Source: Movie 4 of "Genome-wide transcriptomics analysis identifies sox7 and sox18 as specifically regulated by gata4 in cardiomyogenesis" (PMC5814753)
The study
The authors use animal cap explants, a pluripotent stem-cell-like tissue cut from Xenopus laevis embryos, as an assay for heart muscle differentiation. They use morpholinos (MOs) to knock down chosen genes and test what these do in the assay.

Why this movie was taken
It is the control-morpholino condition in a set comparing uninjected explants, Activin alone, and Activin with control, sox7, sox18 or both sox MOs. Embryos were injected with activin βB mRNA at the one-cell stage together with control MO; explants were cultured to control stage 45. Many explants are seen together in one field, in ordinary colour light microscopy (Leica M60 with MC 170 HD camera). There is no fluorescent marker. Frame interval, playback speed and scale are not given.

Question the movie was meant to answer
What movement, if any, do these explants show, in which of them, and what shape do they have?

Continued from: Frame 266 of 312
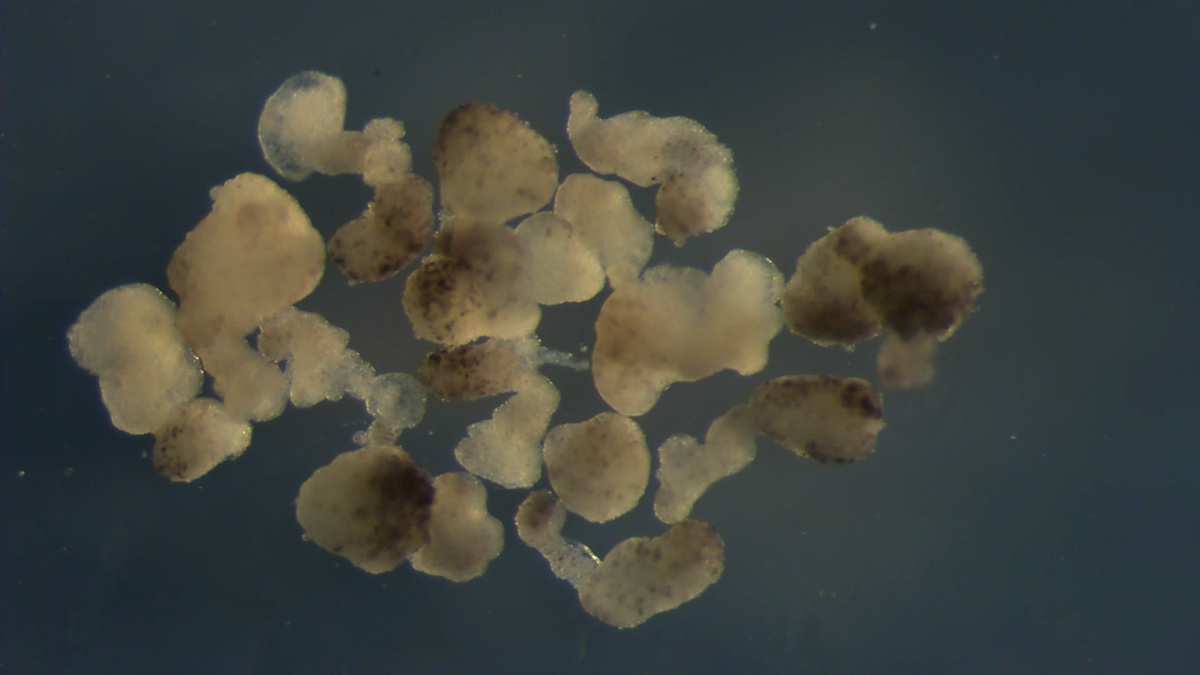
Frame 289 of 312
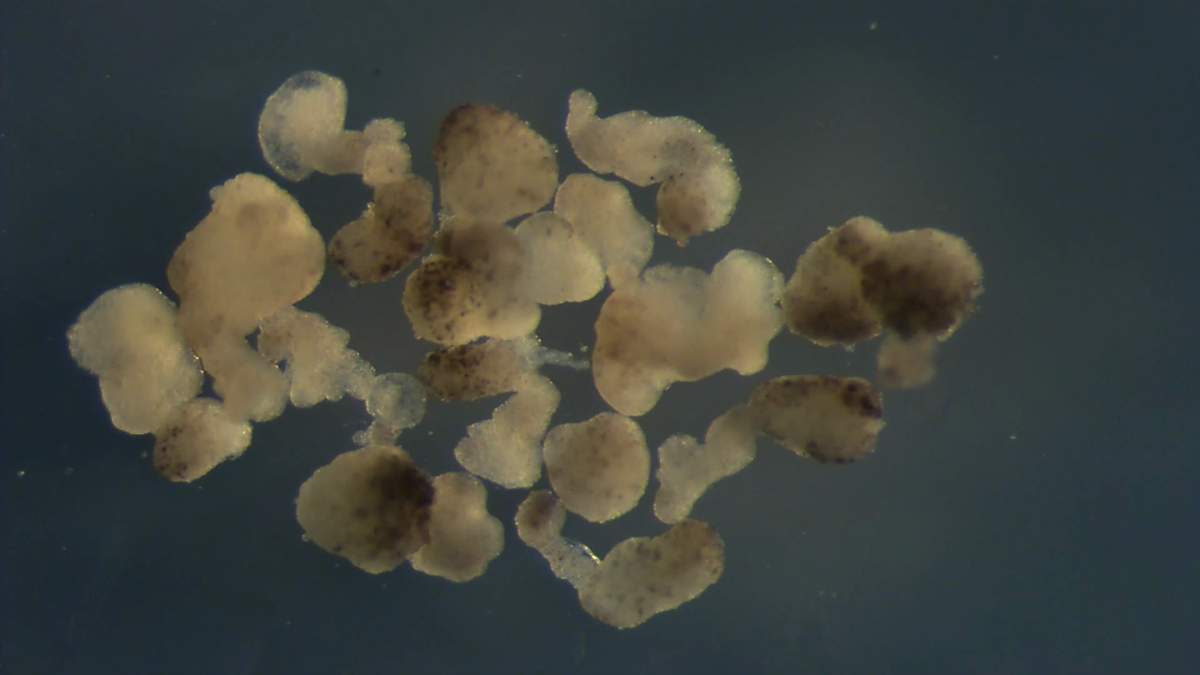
The curved, narrow-tipped explant completes its fifth contraction, tightest near frame 271, half released by about 277 and close to rest by 289. Its tip swings out as its pigmented lobe uncurls, so the piece opens again along its whole bend and does not simply pivot. Muscle within the bend letting go as calcium is cleared would allow this. Five strokes of similar size, 61 to 66 frames apart, make it one of the most regular explants in the dish.

The necked explant shifts again with a peak near frame 275, and the large lobed pale explant draws in to a peak near 276, so fainter activity continues in both.

The jointed and small pigmented explants are at rest, each in the part of its cycle where a pause is expected. A calm interval in one piece therefore says little about whether it has heart muscle; only several cycles can show that.

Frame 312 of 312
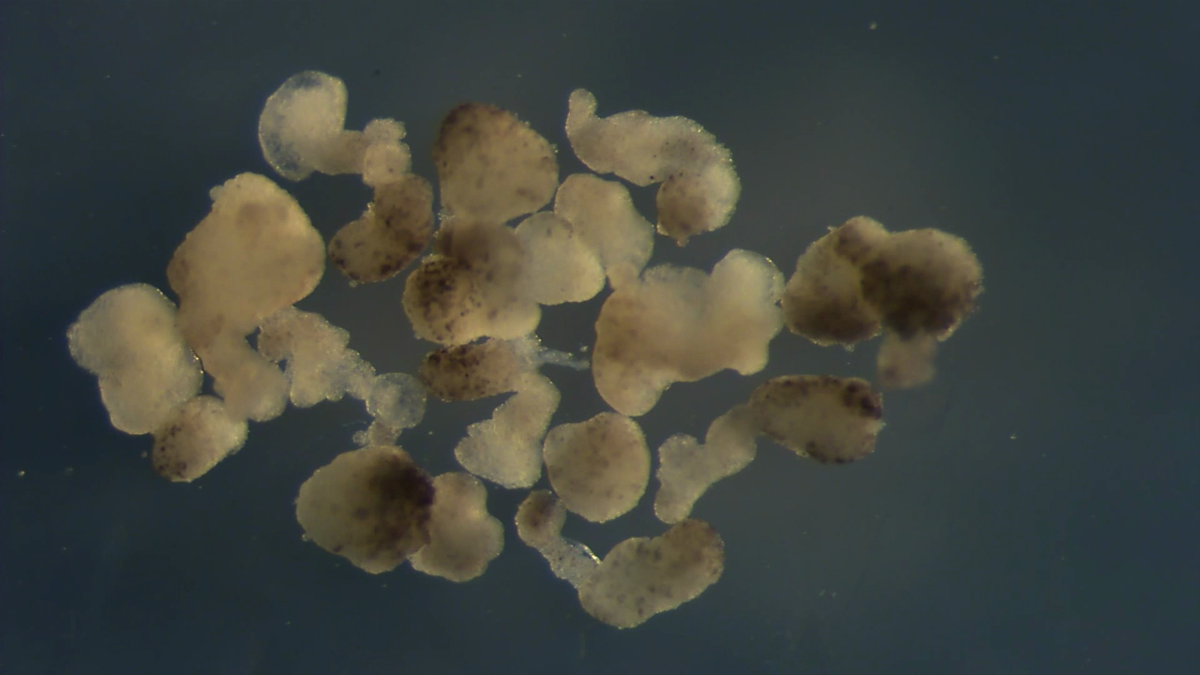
The small pigmented explant contracts for the fifth time as the movie ends. Its free end holds still until about frame 303, then draws in and is near its innermost position at 312. The peaks, near 12, 89, 165, 238 and 312, are 73 to 77 frames apart without a missed beat. The stroke has kept its size, so excitation, calcium release and shortening recur reliably in this patch of tissue.

The jointed and narrow-tipped explants are at rest, as their own intervals predict.

This control-MO dish thus holds clearly, rhythmically contracting tissue. The jointed, narrow-tipped and small pigmented explants beat strongly; the pale wedged piece beats more slowly; the small pale central, large lobed and necked pieces move more faintly. Many others are still or are only pushed by neighbours, and the dark explant at the far end of the group just turns slowly one way, probably on its cilia or by settling. Regular, local, independent pulses are what heart muscle would give where sox7 and sox18 are left active, though staining would be needed to exclude skeletal muscle.

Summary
Activin, made from mRNA injected at the one-cell stage, should signal through Smad2/3 to turn pluripotent animal cap cells into mesoderm and endoderm, some of which can become heart muscle. Control MO should leave sox7 and sox18 active. From frame 1, the roughly two dozen explants were already varied: lobed, bent, necked or rounded, some with translucent swellings or pigmented cells. They kept these overall forms throughout.

Several explants contracted and relaxed rhythmically at fixed sites. The small pigmented explant drew in its free end five times, with peaks near frames 12, 89, 165, 238 and 312. The curved, narrow-tipped explant closed its bend near 20, 81, 147, 208 and 271. The jointed explant bent at its neck near 43, 113, 188 and 256. The pale explant wedged above the large lobed one pulled near 49, 142 and 239. Movements in these first three were a few percent of explant length. Fainter repeats occurred in the necked explant, about every 39 frames, in the large lobed pale explant, about every 45, and twice in the small pale central piece, near 86 and 233. Pacemaker-driven cardiomyocytes, shortening as calcium rises and recoiling as it clears, explain this best. Many other explants were still or only nudged by neighbours.

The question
The movie answers most of it. There is rhythmic movement, strong in three explants, clear in a fourth and faint in perhaps three more. It is a local inward pull followed by full return, not drift. The beating pieces are irregular: curved with a narrow tip, jointed, wedge-shaped or lobed. Some, such as the curved and jointed ones, bend into a C, but no chambered heart can be made out. Compare frames 30 and 44 for the jointed explant, 69 and 81 for the narrow-tipped one, and 78 and 89 for the small pigmented one. In the paper's matching movie of uninjected tissue, the pieces stay rounded and drift or turn with no such pulses visible, whereas explants given Activin alone pulse in several pieces. The movies with sox7 MO, and with sox7 and sox18 MOs together, show less movement, least with both, though some pieces still pulse with sox7 MO alone. The contractions look cardiac, but cell type was not tested. Without a frame interval, no beat rate can be given.

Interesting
First, the explants run at different periods, about 63 frames in the narrow-tipped, 71 in the jointed and 75 in the small pigmented piece, so their phases slide past each other. This points to an independent pacemaker in each explant and rules out a shared jolt or repeated footage. Confidence is high for the separate rhythms and moderate for cardiac pacemakers. Calcium imaging with edge tracking could test it.

Second, the large lobed pale explant moves about every 45 frames, and the wedged pale piece touching it about every 95, close to every second beat. Excitation might cross the contact but fail on alternate beats, as in a 2:1 conduction block. Confidence is low, because the third wedged beat comes some 12 frames later than this would predict, and two unlinked pacemakers or a mechanical push could look the same. Separating the pair, or blocking gap junctions, would show which.

Third, the jointed explant takes about ten frames to bend and somewhat longer to recover, and is past half of its full bend for about 16 frames of each 71. The small pale central piece takes about twice as long to rise and fall. Slower contraction could mean weaker coupling, immature calcium handling or a softer load. This is speculative. Timed high-speed imaging, with staining for cardiac troponin and skeletal muscle markers, would separate these and confirm the cell type.

